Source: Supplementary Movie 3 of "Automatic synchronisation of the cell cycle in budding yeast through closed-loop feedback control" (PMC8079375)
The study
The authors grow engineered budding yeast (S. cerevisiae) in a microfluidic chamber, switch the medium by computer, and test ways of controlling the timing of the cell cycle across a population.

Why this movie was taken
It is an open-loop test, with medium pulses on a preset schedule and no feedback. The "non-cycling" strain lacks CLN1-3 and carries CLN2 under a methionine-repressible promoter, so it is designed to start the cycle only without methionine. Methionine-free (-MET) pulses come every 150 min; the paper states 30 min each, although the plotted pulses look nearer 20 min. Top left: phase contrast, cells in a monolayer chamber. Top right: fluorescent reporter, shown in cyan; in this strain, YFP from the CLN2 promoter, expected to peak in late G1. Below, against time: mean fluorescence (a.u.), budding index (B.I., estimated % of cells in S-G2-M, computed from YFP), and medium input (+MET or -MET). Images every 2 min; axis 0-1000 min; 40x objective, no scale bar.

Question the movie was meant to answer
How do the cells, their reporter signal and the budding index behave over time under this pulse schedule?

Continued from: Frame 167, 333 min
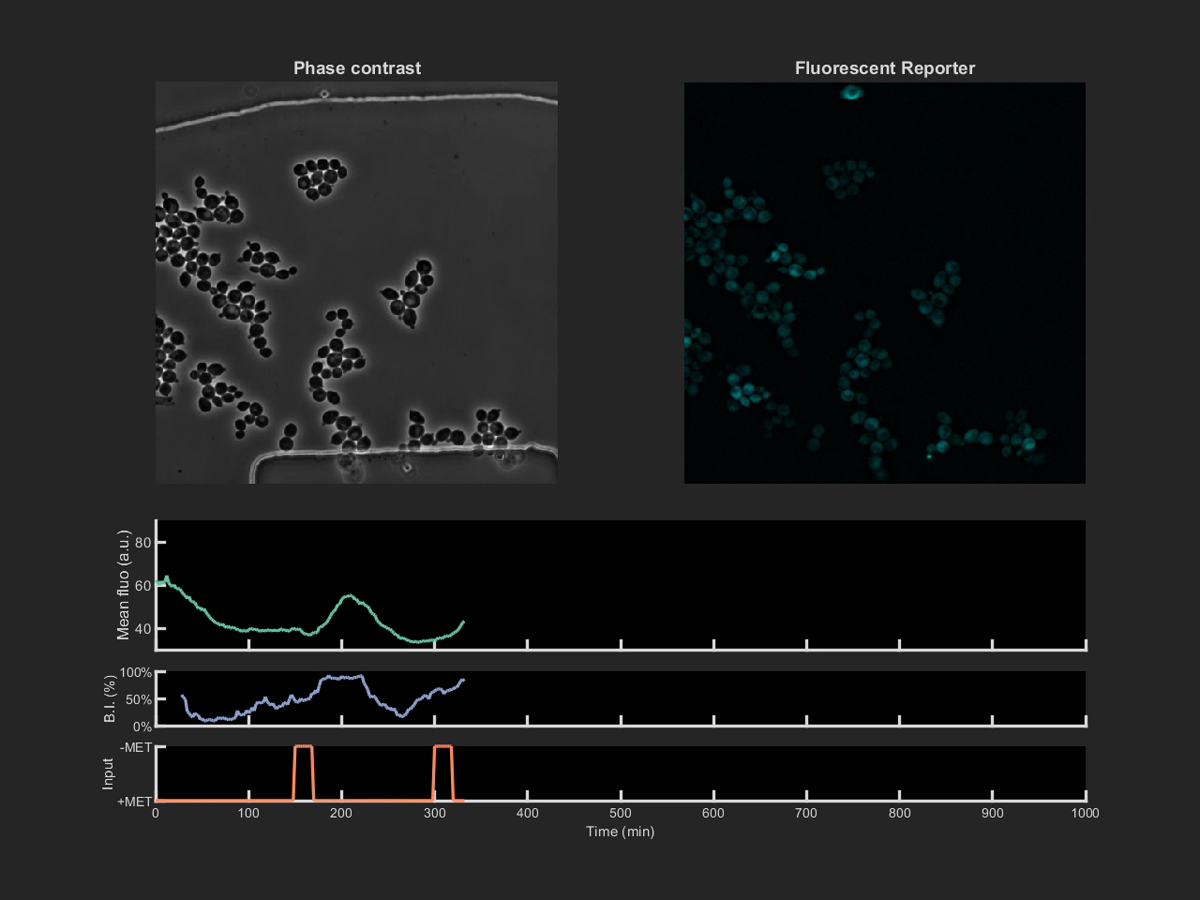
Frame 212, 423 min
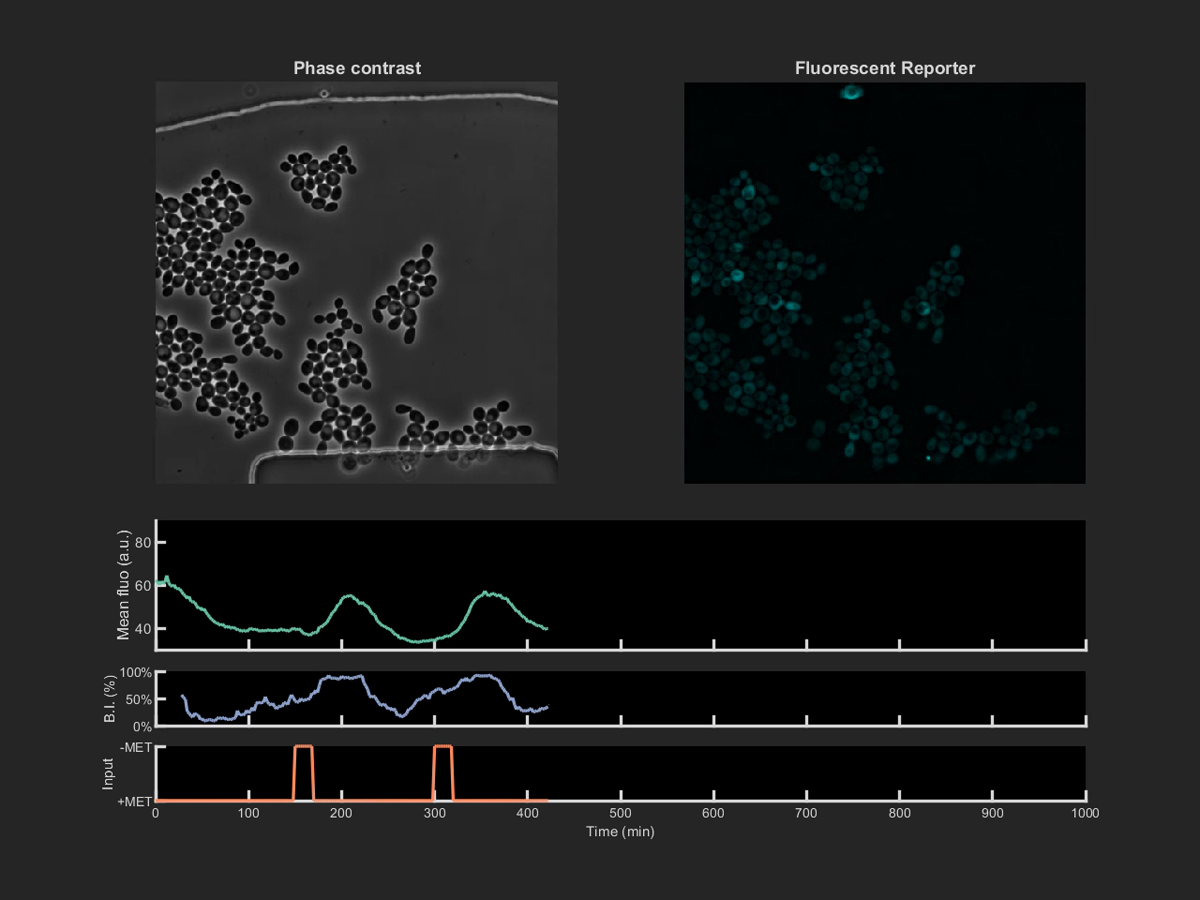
Most of the population has passed Start on the second pulse and is now well into the cycle it triggered. Mean YFP peaks near 57 at about 355 min, roughly 55 min after methionine removal, much like the first response. By 349-363 min small buds have appeared across almost all clusters, including the uppermost one, which had lagged. These buds keep enlarging in methionine, many becoming oval and some approaching mother size, so commitment again outlasts the Cln2 supply.

Not every cell answers. A mother and her daughter from the first pulse, beside the near end of the lower wall, stay dim and unbudded throughout while both enlarge, as expected if they missed Start but kept growing.

This YFP peak is slightly taller and broader than the first, staying near 55-57 until about 370 min before falling to 40. The breadth probably reflects staggered entry, perhaps because small daughters reach Start later, while the fall fits late-G1 transcription shutting off plus dilution into growing buds.

The budding index drops from above 90% to about 30% by 393 min while most buds are still clearly growing, so it probably now underestimates S-G2-M cells. A few cells in the left-hand mass stand out brightly by 393-423 min, one of them bright since about 365 min, so they are probably late or prolonged responders or new escapees.

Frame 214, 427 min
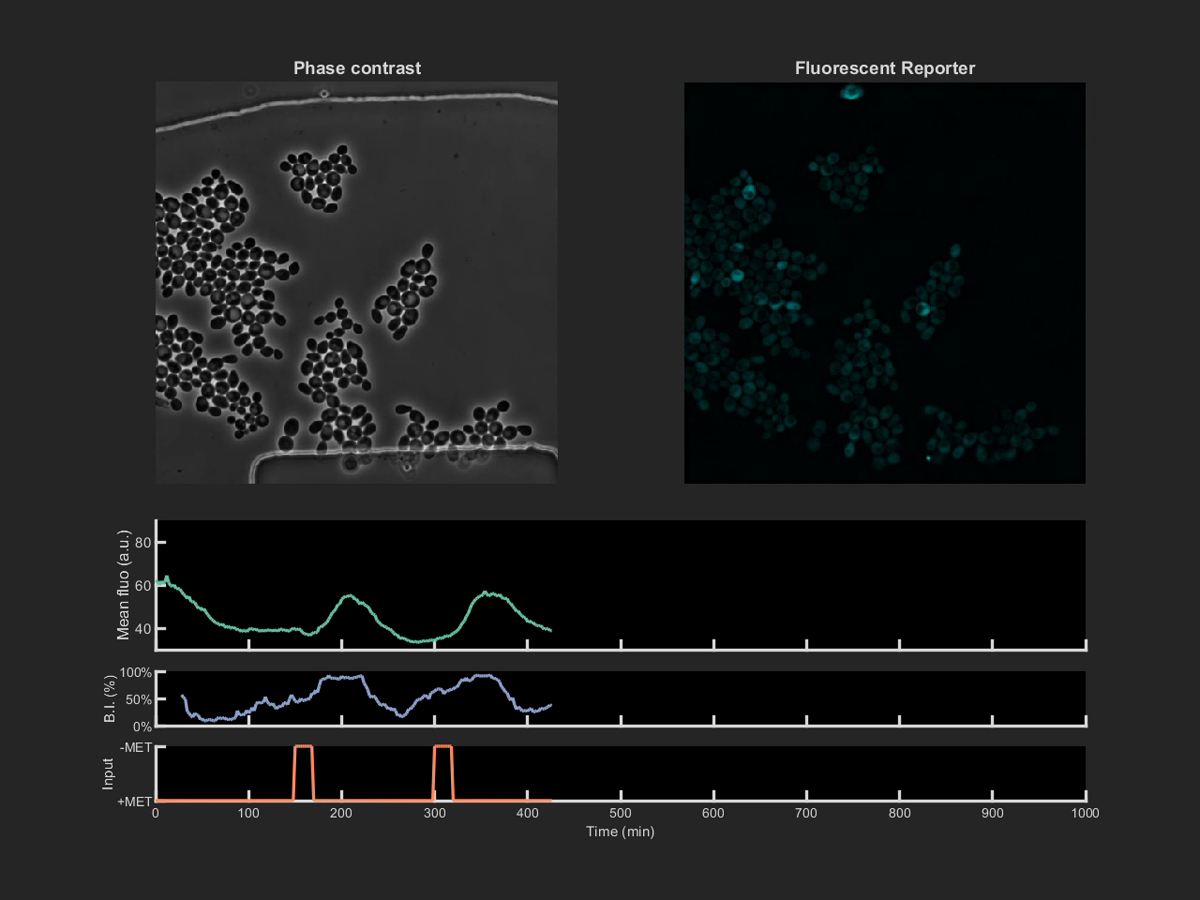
The population is still finishing the cycle triggered by the second pulse, and little changes in these four minutes. Mean YFP slips from about 40 to 39, continuing its shallow decline, as expected if most cells have stopped late-G1 transcription and are diluting the YFP they already made. Buds keep their size and no new one is convincing, so neither division nor a fresh round of Start is visible. The dimming of every cell at 425 min is an imaging effect, since the measured mean barely moves.

The same few cells in the left-hand mass stay bright, as does one in the central chain, which may be brightening slightly. They are probably escapees or late entrants, because methionine is still present and the next scheduled pulse is not due until about 450 min.

The budding index edges up from about 35% to 40% without matching buds. It also rebounded late in the previous cycle while YFP was low, so this rise again probably reflects the YFP-based estimate more than new cell-cycle entry.

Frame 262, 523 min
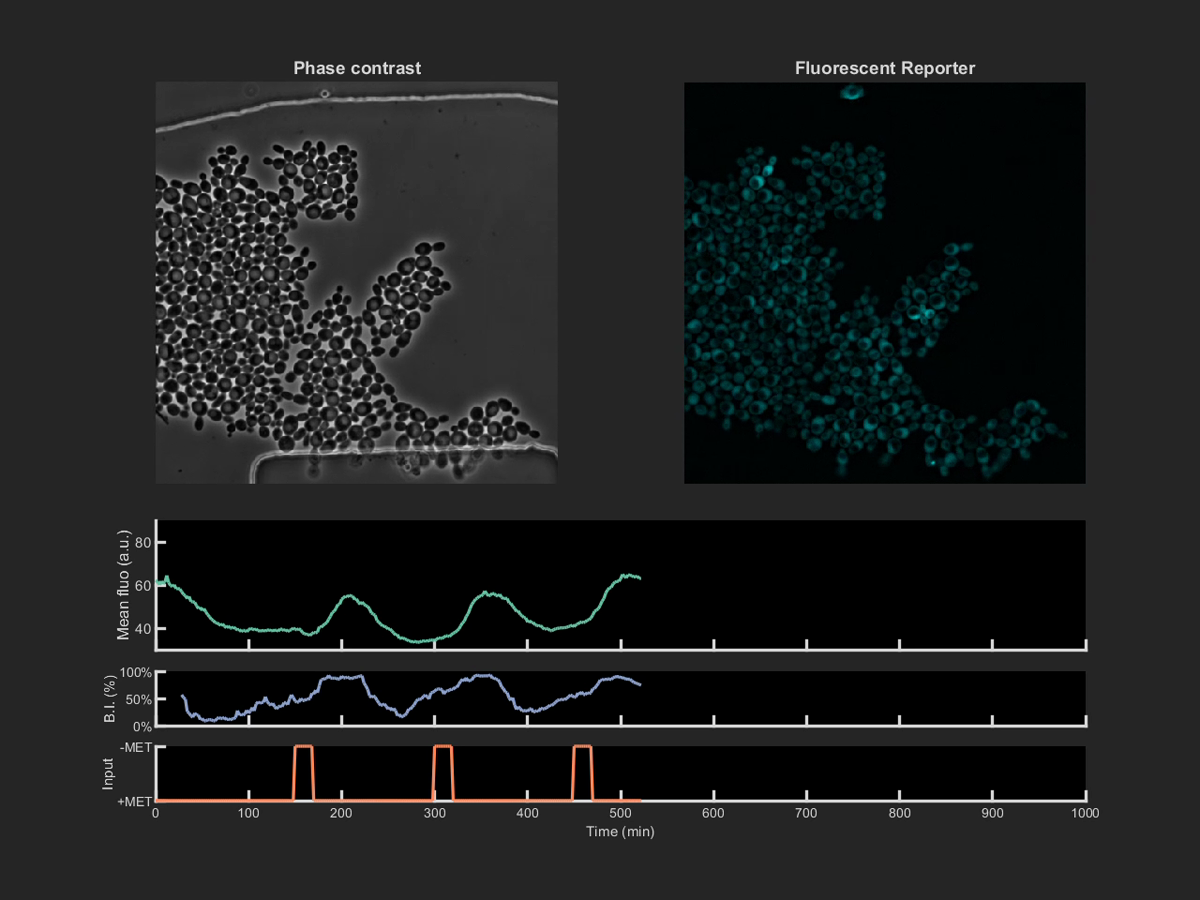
The third pulse, from about 450 to 470 min, has carried most of the population through Start again. YFP brightens in nearly every cluster, its mean steepening after the pulse and peaking near 65 at about 505-510 min, again 55-60 min after methionine removal. Small buds become widespread by about 491-507 min and keep growing in methionine, so the sheet expands and its clusters merge.

This peak is taller than the earlier two. It starts from a higher trough, and cells in the left-hand mass, central cluster and chain were already bright before the pulse, so escapees probably add to it; crowding may also raise the mean. YFP forms crescents in many larger cells, probably because it is excluded from big vacuoles.

Late-G1 transcription is probably beginning to shut off, as the mean eases to about 63. The budding index falls from about 90% to 75% while buds are still small, so it again underestimates cells in S-G2-M.

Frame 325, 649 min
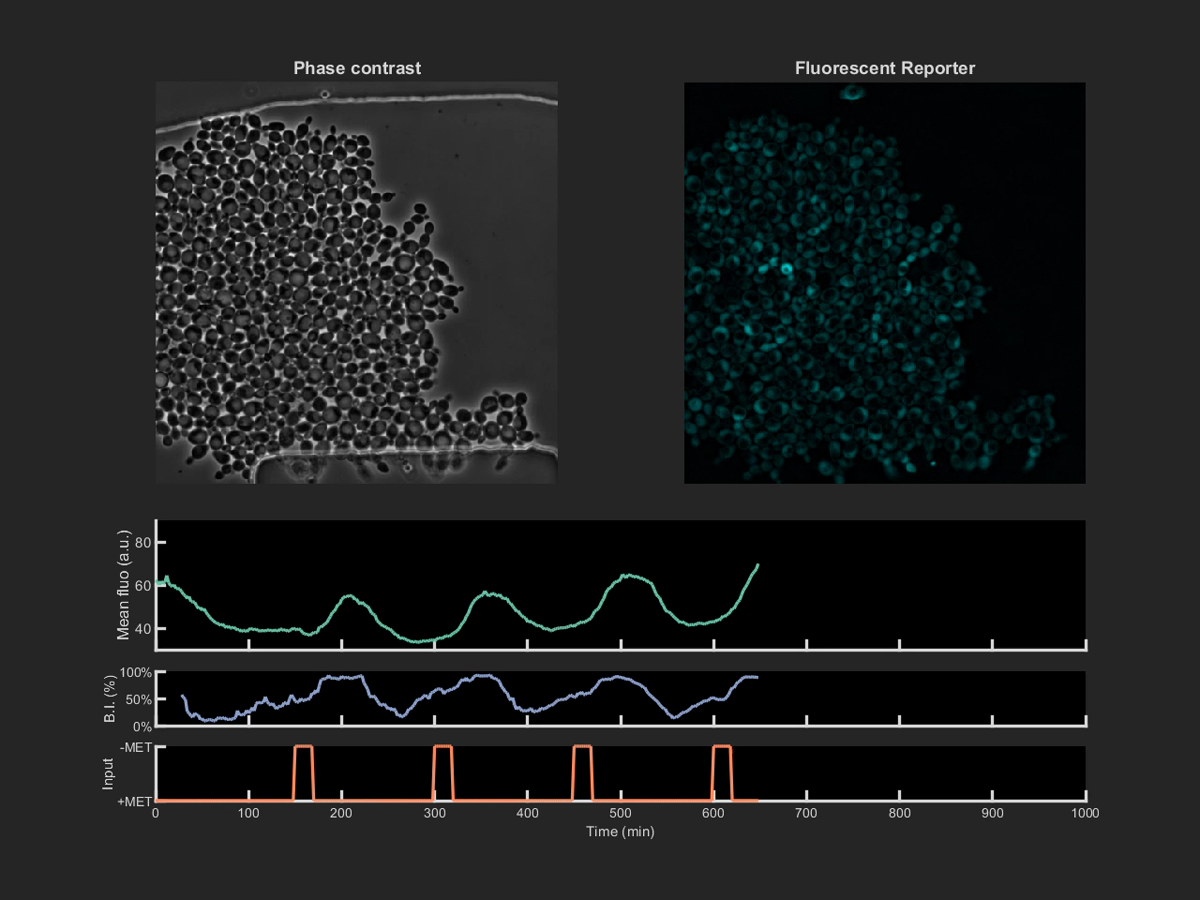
The population has completed most of its third cycle and is now passing Start on the fourth pulse (about 600 to 620 min). Mean YFP first falls from 63 to about 42 by 575 min while buds enlarge and the clusters merge into one sheet, fitting late-G1 shutoff plus dilution by growth. From about 575 to 607 min, scattered cells brighten against dim neighbours before the pulse could act, so escape from the methionine block persists.

After the pulse, YFP rises in nearly every cell, and its mean reaches about 70 at 49 min after methionine removal. This is the highest value yet, but the climb is no steeper than after the second and third pulses (about 9 units per 10 min at its fastest), so it gives no sign that more cells enter together. Larger cells and light from crowded neighbours could raise the level. Small buds show at the sheet's free edge, but the packed interior is hard to score.

The budding index drops to about 15% near 558 min, reaches 50% before the pulse, then about 90%. Its pre-pulse climb again exceeds the visible escape.

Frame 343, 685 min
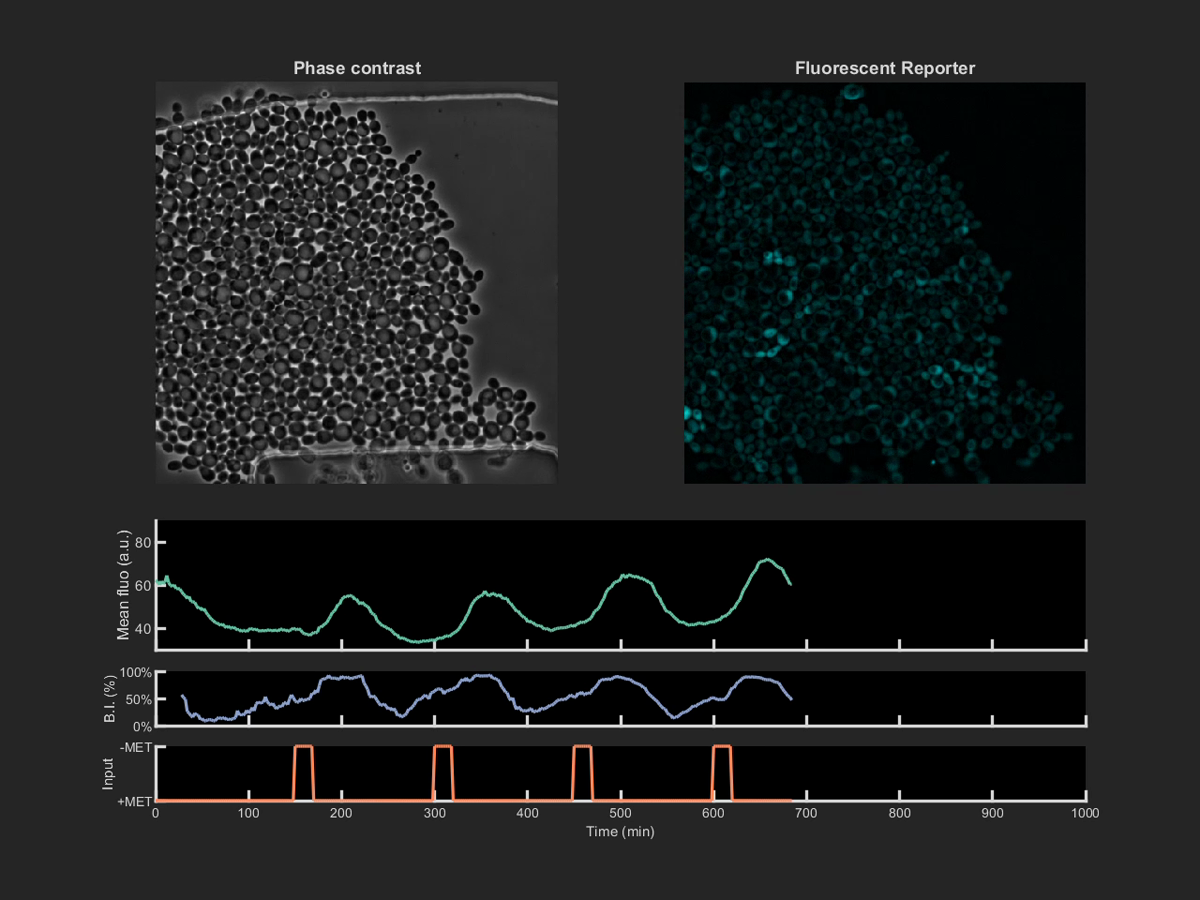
Most of the population is now leaving the late-G1 programme that the fourth pulse switched on. Mean YFP tops out near 72 at about 658 min, 58 min after methionine removal and at much the same delay as before, then falls to about 60. This peak lacks the third one's flat top, which could mean tighter entry through Start, although crowding and cells moving in or out of view also affect the mean. The dimming is widespread, fitting SBF shutoff plus dilution into growing buds. At the free edge, small buds enlarge and the front advances, with cells pressing over the upper wall, so growth continues in methionine.

A few groups behave differently: cells in the interior, near the lower free edge and at the left margin stay bright or brighten after about 661 min. They are probably late entrants or escapees.

The budding index falls from about 90% to 50% while edge buds are still growing, again probably too early to reflect division.

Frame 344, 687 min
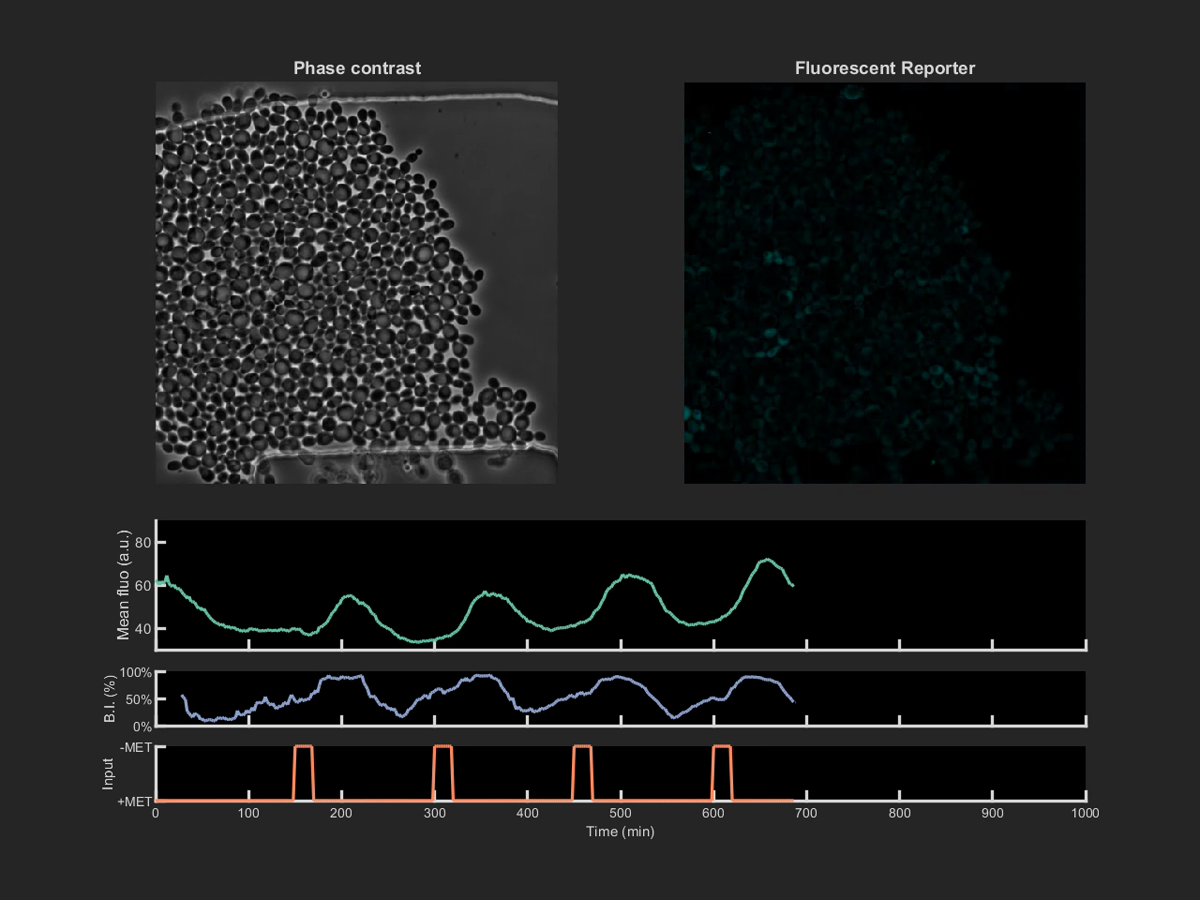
The population is still winding down the late-G1 programme from the fourth pulse, and no distinct cell-cycle event is visible in these two minutes. The sharp dimming of every cell is an imaging effect: mean YFP slips only from about 61 to 60, and a stable fluorescent protein could not be lost from all cells at once. The small real decline fits cells that have largely stopped transcribing the reporter and are diluting existing YFP as they grow.

The interior, lower-edge and left-margin groups still stand out against their neighbours, so their higher YFP content is real and they probably remain late entrants or escapees. In phase contrast, buds at the free edge keep their size and attachment, with no convincing new bud or separation. The budding index nevertheless drops from about 50% to 45%, so it is probably tracking the falling reporter rather than observed divisions.

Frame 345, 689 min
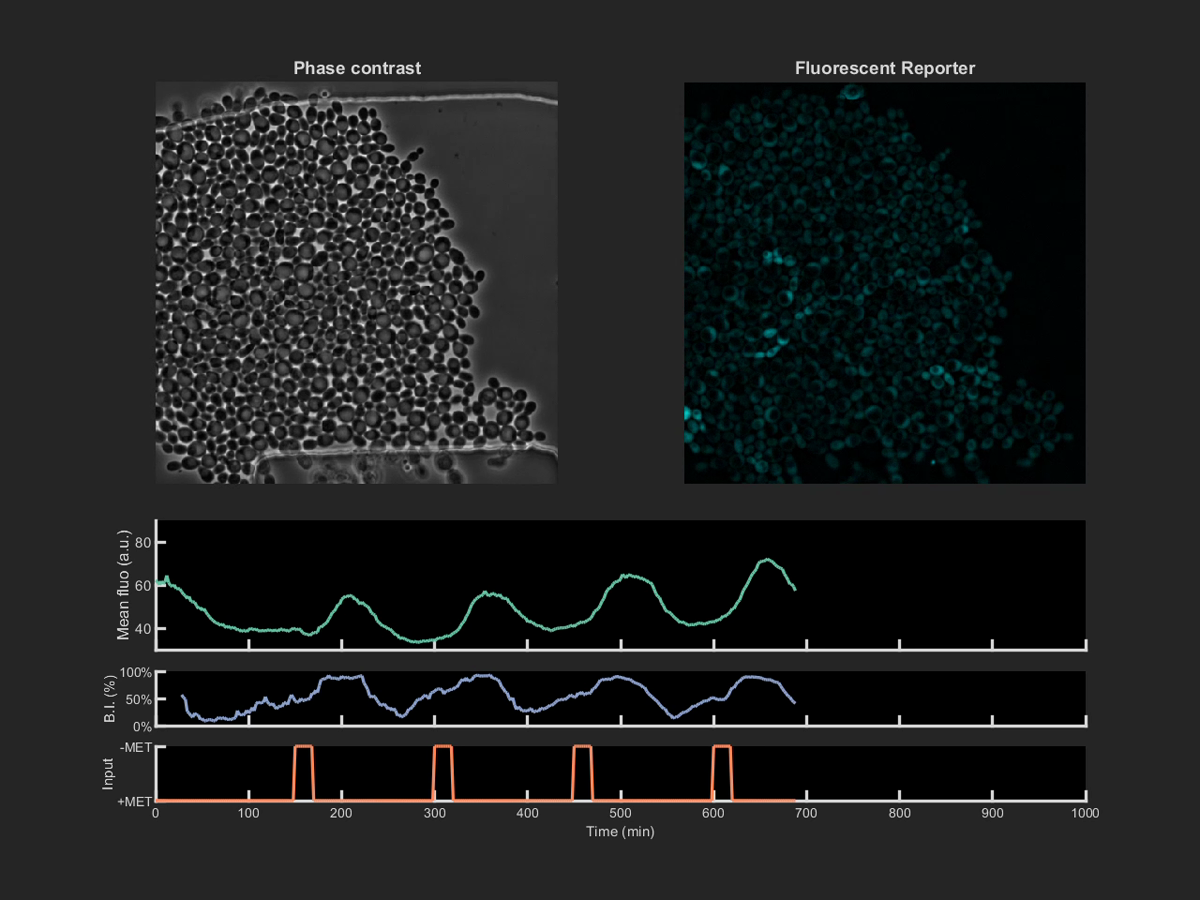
The population keeps running down the late-G1 programme from the fourth pulse, with no new cell-cycle event in these two minutes. Cells across the sheet regain their YFP signal at once while the mean slips from about 60 to 58, confirming that the dimming at 687 min was an imaging effect. The same interior, lower-edge and left-margin groups remain brightest, so they probably are late entrants or escapees, though retained YFP could look similar.

Mean YFP has lost about a fifth since its peak near 658 min. Growth dilution alone could nearly explain that if cell volume doubles in roughly 100 min. If part of the signal is constant background, however, the true loss is faster, and YFP turnover probably contributes.

Edge buds stay attached and no new bud is convincing. The budding index still edges down, from about 45% to 42%, without visible division to match.

